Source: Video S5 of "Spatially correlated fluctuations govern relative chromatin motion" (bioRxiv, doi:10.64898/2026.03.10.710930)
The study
The authors track pairs of fluorescently labelled DNA loci in living fly embryos and mouse embryonic stem cells (mESCs), and combine this with polymer simulations to ask what determines how two loci move relative to each other.

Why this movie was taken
It is the representative untreated example for an experiment in which other mESCs are depleted of ATP (rotenone plus 2-deoxy-D-glucose). The line carries LacO and TetO arrays 150 kb apart. Left panel, green: LacI*-eGFP, which marks the LacO array. Right panel, orange: TetR-tdTomato, which marks the TetO array. Both panels show the same field. A small black circle is drawn in each panel; the caption does not explain it, but it presumably marks the tracked spot. Each frame is a maximum intensity projection (9 planes, 0.3 µm apart; widefield microscope, oblique illumination), every 2 s for 5 min. The printed clock runs from 00:00 to 05:00 min. Scale bar 5 µm.

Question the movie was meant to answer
How do the two labelled loci move, individually and relative to each other, in an untreated cell?

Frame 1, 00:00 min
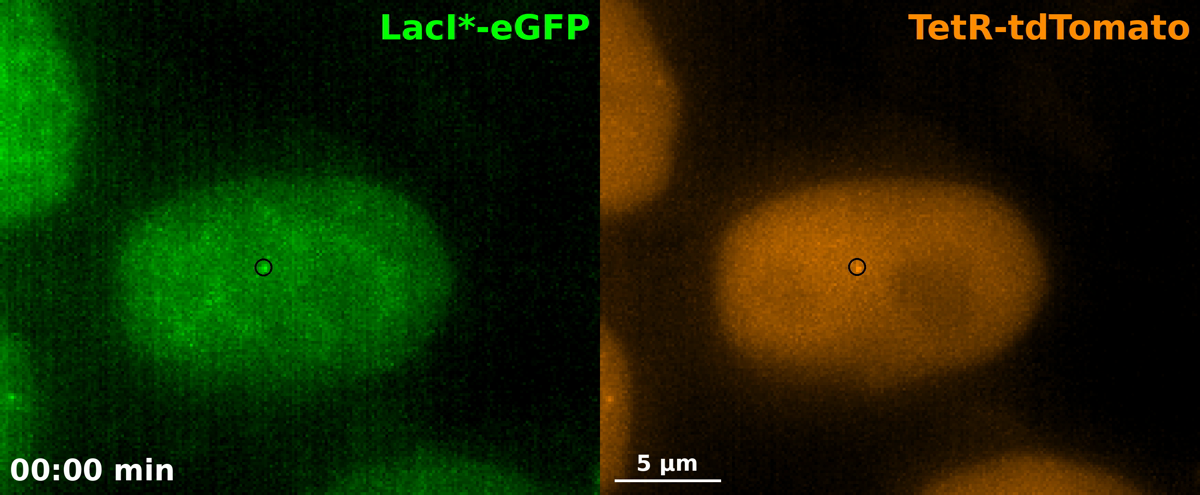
Each mouse embryonic stem cell here carries two repressor-binding arrays 150 kb apart on one chromosome: LacO, bound by LacI\*-eGFP, and TetO, bound by TetR-tdTomato. Many repressors gather on each array and make a spot, while unbound or nonspecifically bound protein fills the rest of the nucleus. The two loci are joined by chromatin, a flexible polymer. Thermal collisions jiggle it, its connectivity and the crowded surroundings hold it back, and ATP-using processes such as transcription, remodelling and cohesin loop extrusion could add to or constrain that motion. This untreated cell gives the reference against which ATP depletion can be judged.

The central cell is in interphase: its nucleus is a smooth oval about 15 µm long that retains both repressors, with no condensed chromosomes. TetR is thinner in a rounded region beside the locus, probably a nucleolus. Each array shows as one faint spot in its circle, well inside the nucleus, so sister copies, if present, are unresolved. The loci lie within roughly 0.3 µm of each other in projection, so the intervening 150 kb is compactly folded; channel misalignment could account for part of that offset, and depth is hidden. A neighbouring nucleus also shows a spot for each marker. One frame cannot reveal motion.

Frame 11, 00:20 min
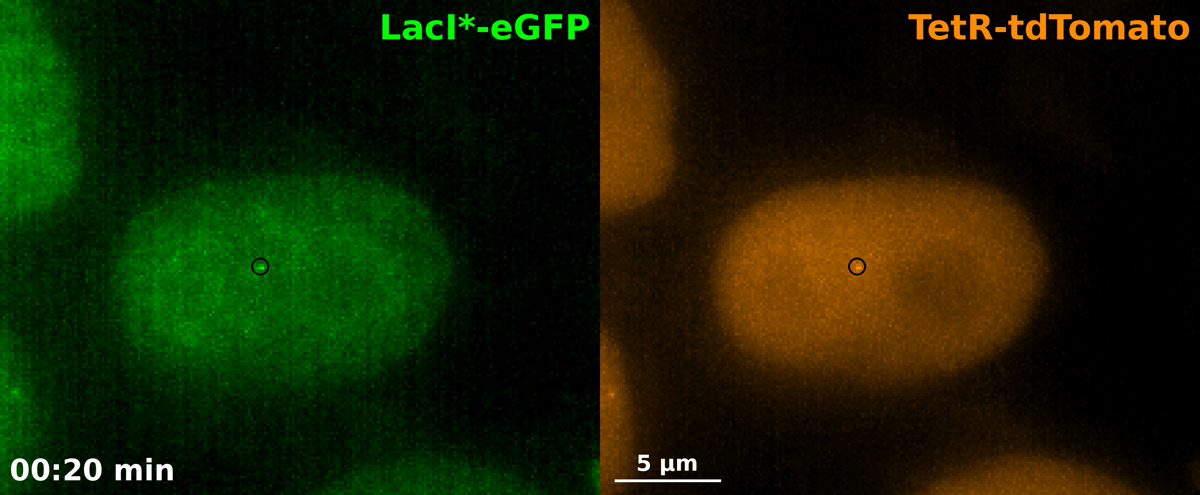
The two loci jiggle within a small territory rather than travelling, as expected of segments held in a chromatin polymer: collisions displace each array, and its chromatin and crowded surroundings pull it back. Over 20 s the LacO spot shifts back and forth by about 0.1–0.2 µm, and TetO stays within about 0.15–0.2 µm of its start. Their projected separation narrows from about 0.3 µm to 0.17 µm by 6 s, widens to 0.35–0.4 µm between 10 and 16 s, and is back near 0.15 µm at 20 s. That is fluctuation, not steady approach, so there is no sign here of a loop being reeled in. Single steps are close to the localisation error, but the swing in separation exceeds it; depth is hidden.

The nucleus barely moves, so its bulk motion does not explain the changing separation. In the neighbouring nucleus both spots shift about 0.2–0.3 µm in the same direction, probably through shared chromatin or whole-nucleus movement, which a relative measurement would cancel. Thermal and ATP-driven contributions cannot be separated from this cell alone.

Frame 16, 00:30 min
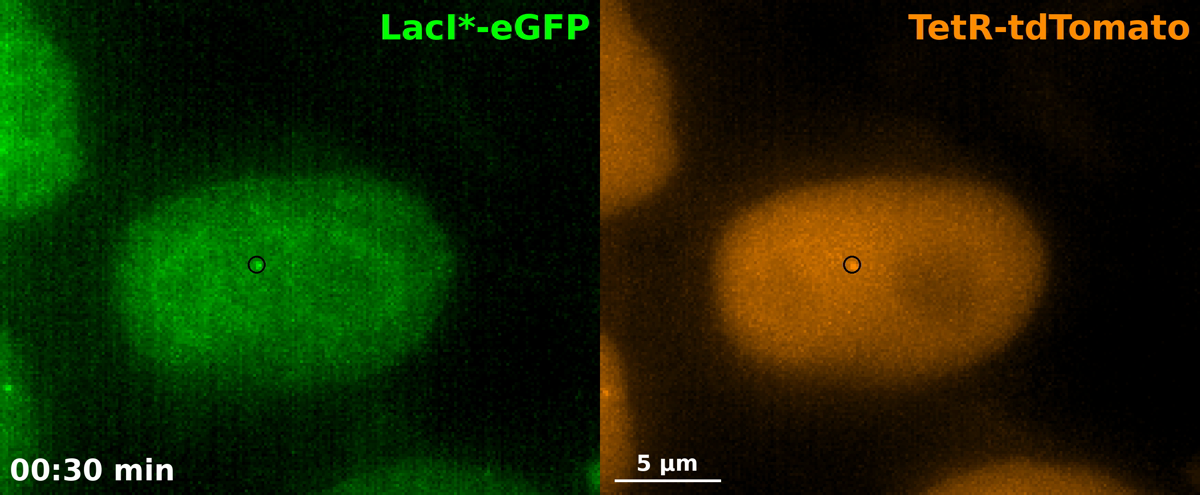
Over these 10 s the two loci mostly move together: LacO and TetO each end about 0.2–0.25 µm from where they began, displaced away from the probable nucleolus, with the clearest step between 24 and 26 s. Their projected separation dips to about 0.06 µm at 22 s and ends near 0.2 µm, so relative motion is smaller than the shared displacement. A 150 kb tether would transmit displacements to both arrays, but it need not be the cause: the repressor texture around the pair, out to about 3 µm and probably reporting chromatin density, shifts partly the same way, whereas the nuclear ends hardly move. In other cells chromatin moves coherently over micrometres (PMC9225503), so a shared push from the surroundings would carry both loci whether or not they were linked.

The neighbouring nucleus's spots also move about 0.3–0.4 µm in a similar direction, yet the tracked nucleus's outline stays put, which favours local chromatin motion over stage drift. Nothing shows sustained approach or directed transport, and one step cannot reveal whether ATP drives it.

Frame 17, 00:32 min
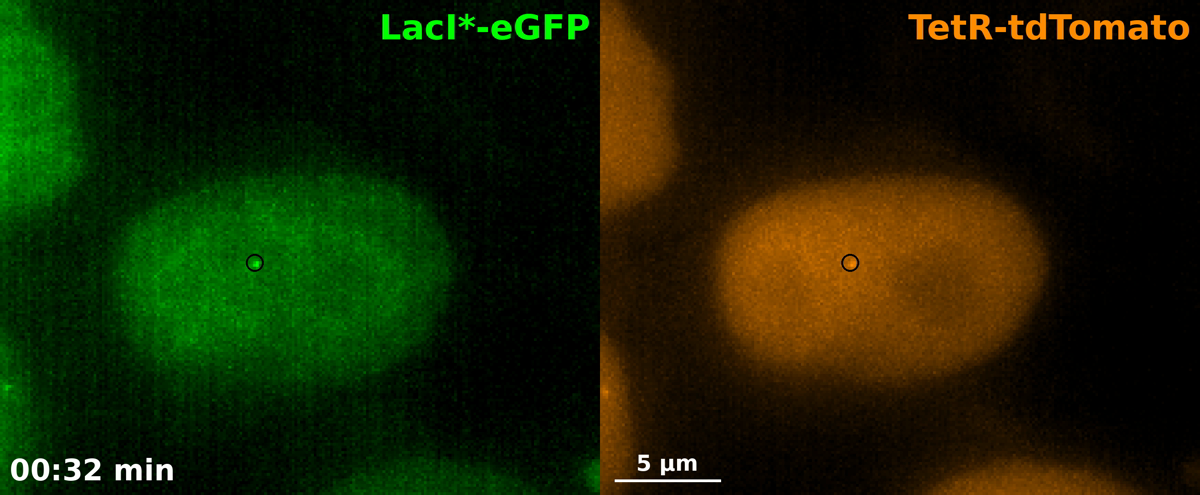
The two loci again step together. LacO and TetO each move about 0.1–0.15 µm in the same direction within 2 s, while their projected separation stays near 0.2 µm. The likely explanation is that the chromatin holding both arrays was displaced as one piece, with the 150 kb between them and the surrounding domain passing the push along. Any independent jiggle this time is too small to distinguish from localisation error.

The nuclear outline and probable nucleolus stay essentially in place, and the neighbouring cell's LacO spot hardly shifts. Stage drift is therefore a weaker explanation than it was for the 24–26 s step, although slight local movement or rotation of this nucleus remains possible. The step is no larger than earlier ones, so it fits ordinary constrained fluctuation rather than transport. With the separation unchanged, there is no sign of the intervening chromatin being reeled in or released, and one step cannot reveal any ATP-driven part.

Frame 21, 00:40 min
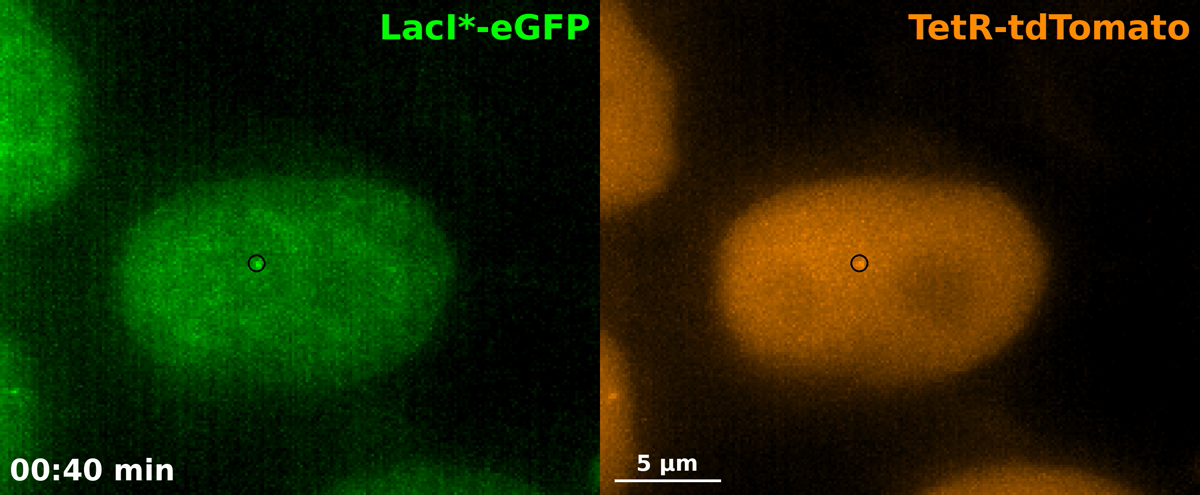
The two loci now move independently: TetO travels about 0.4 µm toward the probable nucleolus in 8 s, while LacO stays within about 0.1 µm of its 32 s position. TetO covers the distance in several small steps, the clearest between 34 and 36 s, and passes LacO in projection by 36 s. The separation falls from roughly 0.2 µm to 0.12 µm by 34 s, then stays near 0.15 µm with TetO on the other side.

The 150 kb link therefore couples the arrays only loosely, leaving slack for their separation to reorient. A fixed channel misalignment cannot produce this reversal. The nuclear outline and probable nucleolus barely move, so local chromatin motion is likeliest. The neighbour's two spots shift together by about 0.4 µm, but shared drift would have carried LacO too.

Four steps in one direction can arise by chance, and local active pushing is also possible. Loop extrusion is a poor fit: at less than 0.5 kb/s, as estimated in human cells (PMC12695666), it would reel in only a few of the 150 kb in 8 s.

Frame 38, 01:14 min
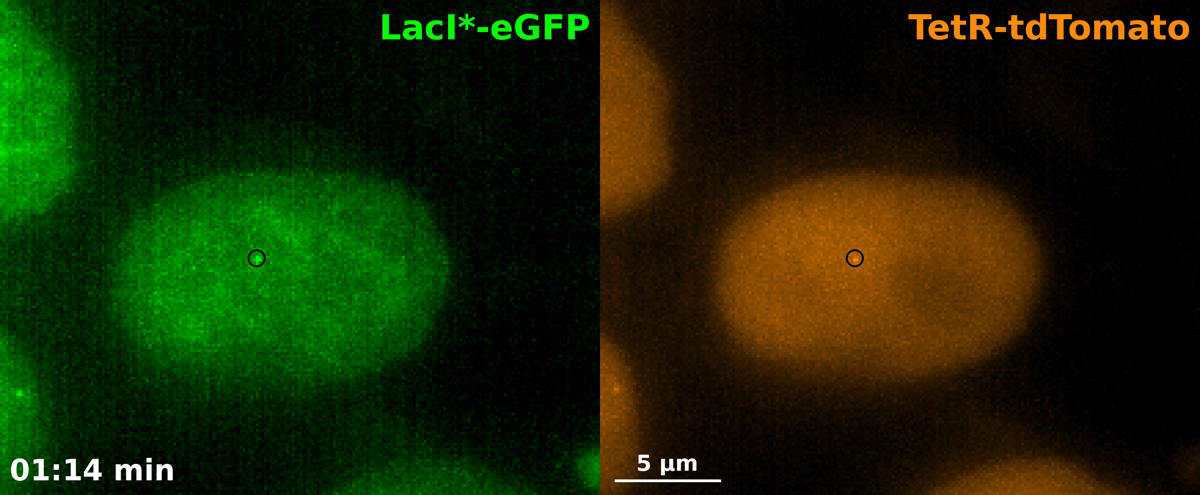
TetO's excursion toward the probable nucleolus reverses, so it looks like a fluctuation within the chromatin tether rather than directed transport. By 46 s TetO has moved back about 0.2 µm while LacO has moved about 0.2 µm the other way, so the two swap sides again and restore their earlier order. Their projected separation stretches to about 0.3 µm at 46–48 s and stays at 0.25–0.3 µm until 58 s, as LacO drifts a little farther toward the nucleolus. It then closes unevenly, swinging between about 0.12 and 0.26 µm before reaching 0.1 µm at 74 s. Each locus therefore wanders in turn while the 150 kb between them keeps them close. The linker probably reorients and relaxes within seconds, although depth is hidden.

After 56 s both loci also shift about 0.2 µm toward the nearer side of the nuclear envelope. The nuclear outline and the repressor texture around the pair move slightly the same way, so part of this is probably whole-nucleus or regional chromatin motion. The separation widened before narrowing, so this is not steady reeling in; ATP's contribution remains unresolved.

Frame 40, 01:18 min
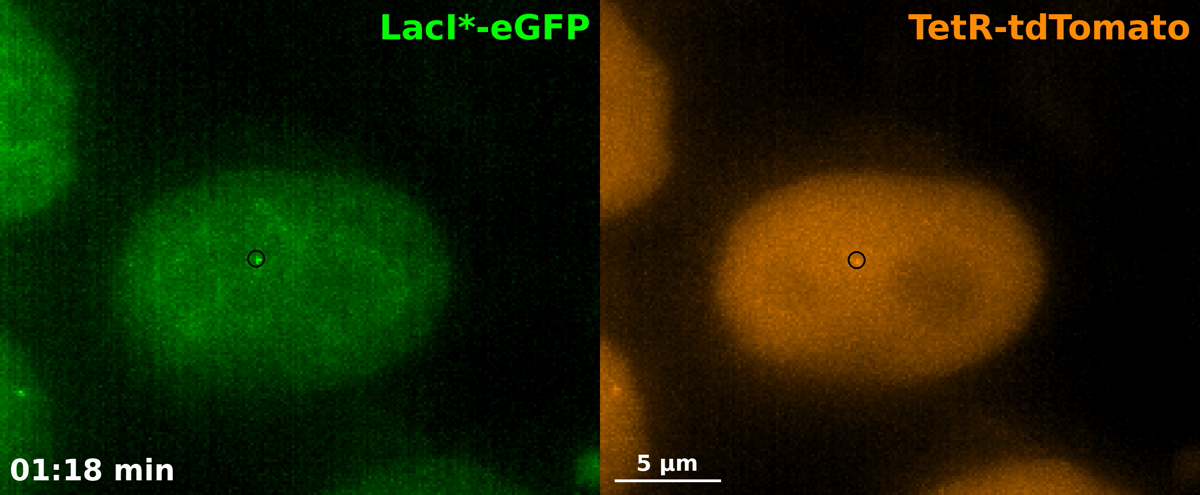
The two loci stay in their small territory and make a brief, mostly shared jiggle, as expected if the chromatin between and around them couples their motion over seconds. LacO and TetO each shift about 0.1 µm or less away from the probable nucleolus by 76 s, then return about 0.1–0.15 µm toward it by 78 s. Their projected separation remains just below 0.1 µm, so the 150 kb linker holds the compact state it reached at 74 s; these small steps reveal neither reeling in nor release.

The nuclear outline hardly moves, and the neighbour's two spots shift slightly the opposite way and back. Simple stage drift is therefore unlikely, although every step is close to the localisation error. The shift toward the near envelope seen earlier does not continue. The LacI* haze dims in all nuclei together at 78 s while the spot persists, which points to illumination or display scaling rather than repressor leaving the array.

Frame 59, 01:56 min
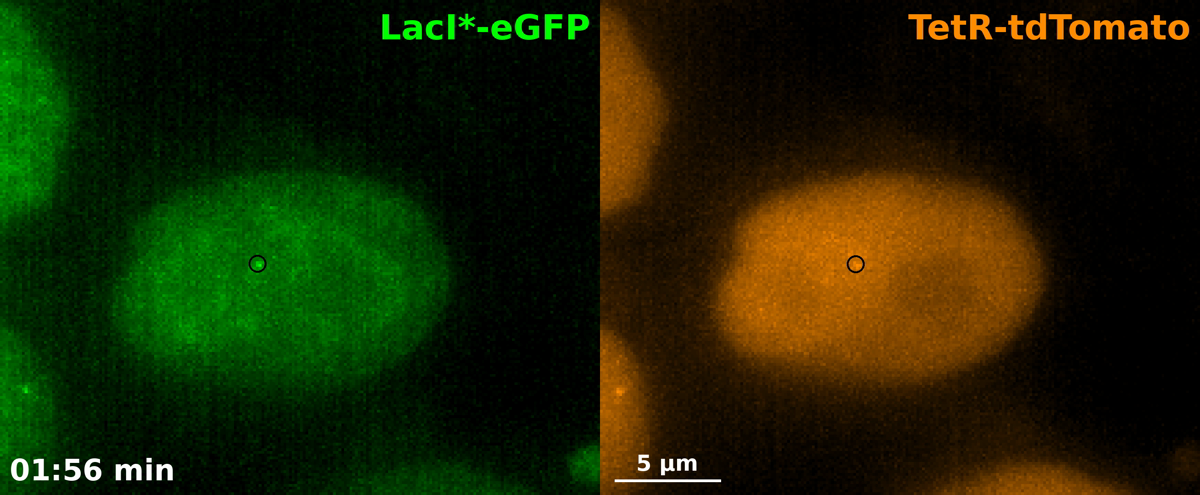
The nucleus is now being deformed while the two loci stay together inside it. From about 01:48, its end farthest from the probable nucleolus loses its smooth curve, and by 01:56 a dent about 0.2 µm deep is clear in both repressor signals, so the envelope itself has probably changed shape. Cytoskeletal forces or pressure from adjacent cells are likely causes: the dented end faces two neighbours whose nuclei are moving, the upper one withdrawing by about 0.6 µm and the lower one advancing. A small rotation bringing an existing fold into view remains possible.

About 6 µm from the dent, LacO and TetO mostly jiggle within 0.1–0.2 µm and end roughly 0.2 µm farther from the nearer envelope, LacO moving mainly before 01:50 and TetO after it. The nucleus's centre shifts about 0.1 µm the same way, so part of this is probably nuclear movement or deformation. The projected separation never exceeds about 0.15 µm and averages 0.09 µm, so the 150 kb linker has been compact for about 40 s since 01:14. A transient cohesin loop or a slack linker folded by chance would look alike, and a gap in depth would be hidden.

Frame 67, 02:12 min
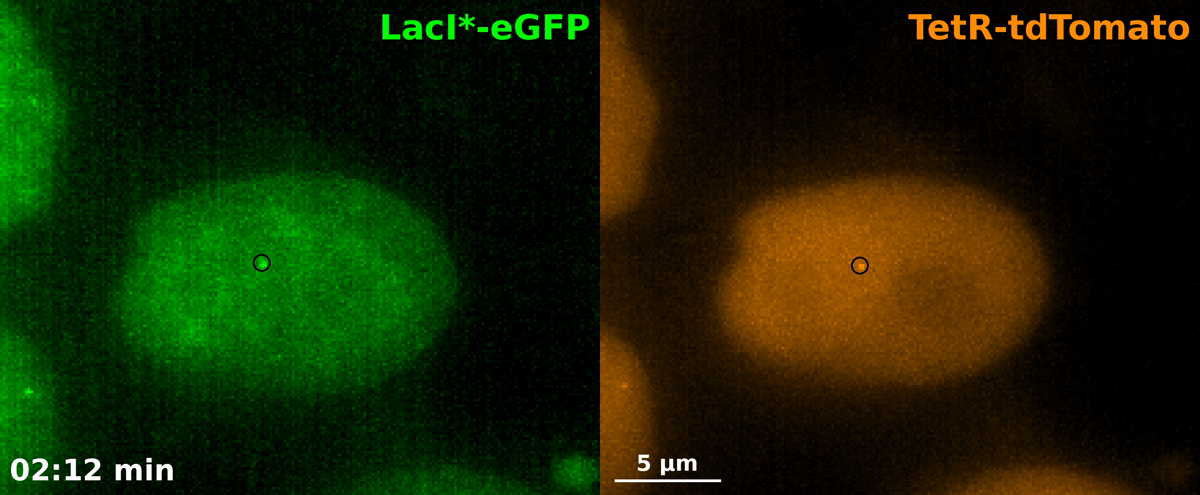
The whole nucleus now carries the two loci with it, so much of their individual displacement here is probably not chromatin motion within the nucleus. Between 01:56 and 02:12, LacO and TetO both creep about 0.2 µm away from the dented end, in small steps. The nuclear outline shifts by about the same amount in the same direction. The interior near the probable nucleolus also swings about 0.25 µm away from the nearer envelope while the dented end does not, so the nucleus probably rotates or shears slightly. Simple stage drift cannot explain this, because the upper neighbour's near edge retreats the opposite way by about 0.2 µm. Cell movement or cytoskeletal forces on the nuclei are likelier. The dent deepens to nearly 0.3 µm, so it is not a momentary flicker, although a rotated fold remains possible.

The projected LacO–TetO separation stays around 0.1–0.15 µm, changing by no more than ordinary jiggle and localisation error. Shared nuclear translation cancels in that measure, and the 150 kb linker remains compact, now for nearly a minute. The TetR haze is dimmer across nuclei at 02:12 while the spot persists, suggesting illumination or display scaling rather than unbinding.

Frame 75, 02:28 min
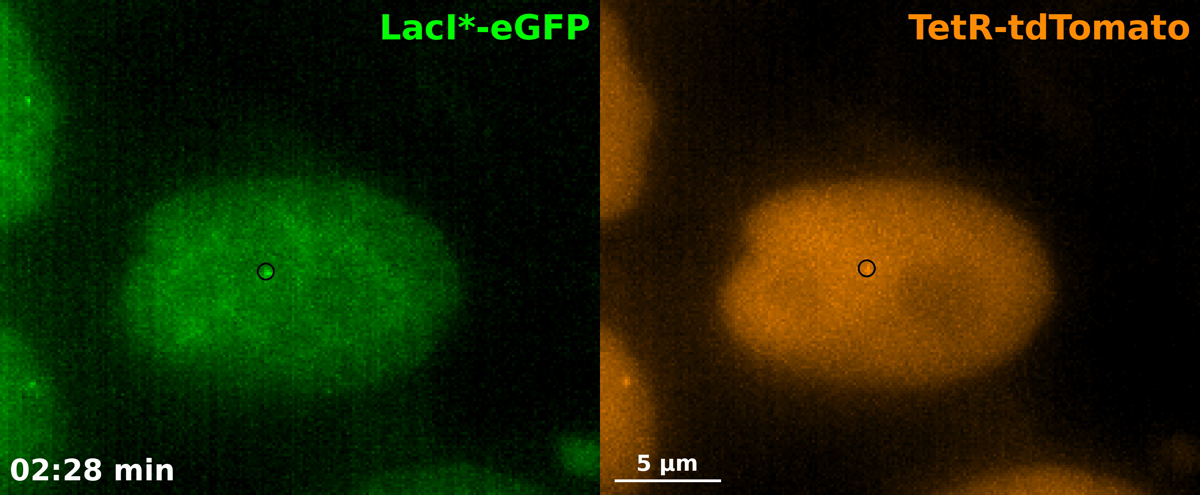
The 150 kb linker lets the two loci swap their order while keeping them close. LacO shifts about 0.4 µm away from the nearer envelope, mostly between 02:14 and 02:20, whereas TetO moves only about 0.1–0.2 µm that way. The spots nearly coincide in projection at 02:18, then LacO lies on the other side of TetO. Their separation starts and ends near 0.16 µm, so distance alone would hide this reorientation. The compact state that began at 01:14 loosens only from about 02:22, after more than a minute, so closeness of that length is reversible here. The exchange fits a slack, fluctuating tether better than a rigid loop or steady reeling in; depth remains hidden.

Along the nucleus's long axis, both loci also move about 0.2–0.3 µm farther from the dented end, and the nucleus shifts roughly 0.15 µm with them. The dent reaches its greatest depth, about 0.3 µm, while the upper neighbour's edge retreats another 0.2 µm, supporting continued mechanical rearrangement between cells. The lower neighbour's spots move opposite to LacO's main shift, arguing against stage drift. Whole-nucleus movement cannot explain the exchange; ATP's role remains unresolved.

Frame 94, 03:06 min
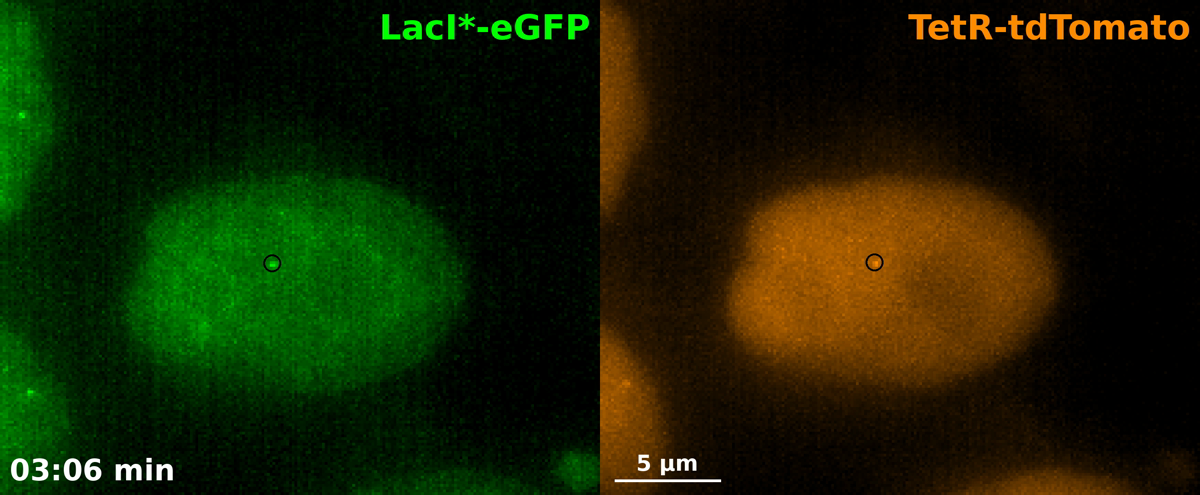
The two loci now move largely as a pair, about 0.5 µm each over 38 s, while their 150 kb linker keeps fluctuating. After a small opposite move by 02:34, LacO and TetO shift toward the nearer envelope, undoing LacO's previous shift away from it. They also creep away from the dented end, with a shared step of about 0.25–0.3 µm between 02:54 and 03:00 that partly reverses by 03:06.

The nucleus moves about 0.2 µm along its long axis, which explains much of the creep, but its near edge hardly follows the loci's sideways shift. The repressor texture within about 3 µm of the pair moves the same way by 0.1–0.2 µm, and so does the nucleolar region, while the dented end does not. The pair is therefore probably carried by a wide stretch of chromatin, or by slight nuclear rotation. The projected separation stays more open than before, mostly 0.2–0.3 µm with peaks near 02:40 and 02:50, turns toward the nucleolus by 02:48, and touches about 0.1 µm only at 03:06: fluctuations of a loose tether, without sustained reeling in.

The dent becomes shallower, from about 0.3 to 0.2 µm, so the envelope is probably relaxing as the cells rearrange; the upper neighbour's edge keeps retreating while the lower neighbour advances.

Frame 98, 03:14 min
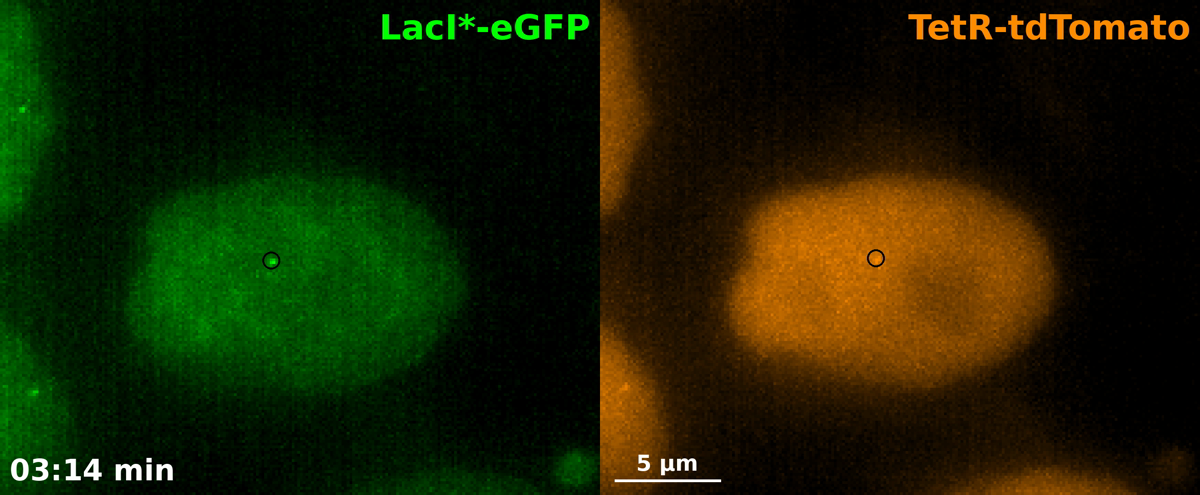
The linker between the loci opens again after its brief close approach: the projected LacO–TetO separation widens from about 0.1 µm to 0.25–0.3 µm by 03:08 and stays near that until 03:14. TetO does most of the moving, shifting about 0.2 µm toward the nearer envelope in small, uneven steps. LacO lags and follows by only about 0.1 µm, mainly in the last 2 s. The nuclear outline and probable nucleolus hardly move, so this is probably local chromatin motion, and whole-nucleus movement would not change the separation.

The narrow spacing at 03:06 was therefore a passing conformation, not a held loop. A return within 2 s to a spacing seen several times before fits thermal fluctuation of a slack 150 kb tether, although an active local push is possible. Rotation of the linker out of the depth axis could produce the same widening, and TetO's weak contrast makes the exact distance uncertain.

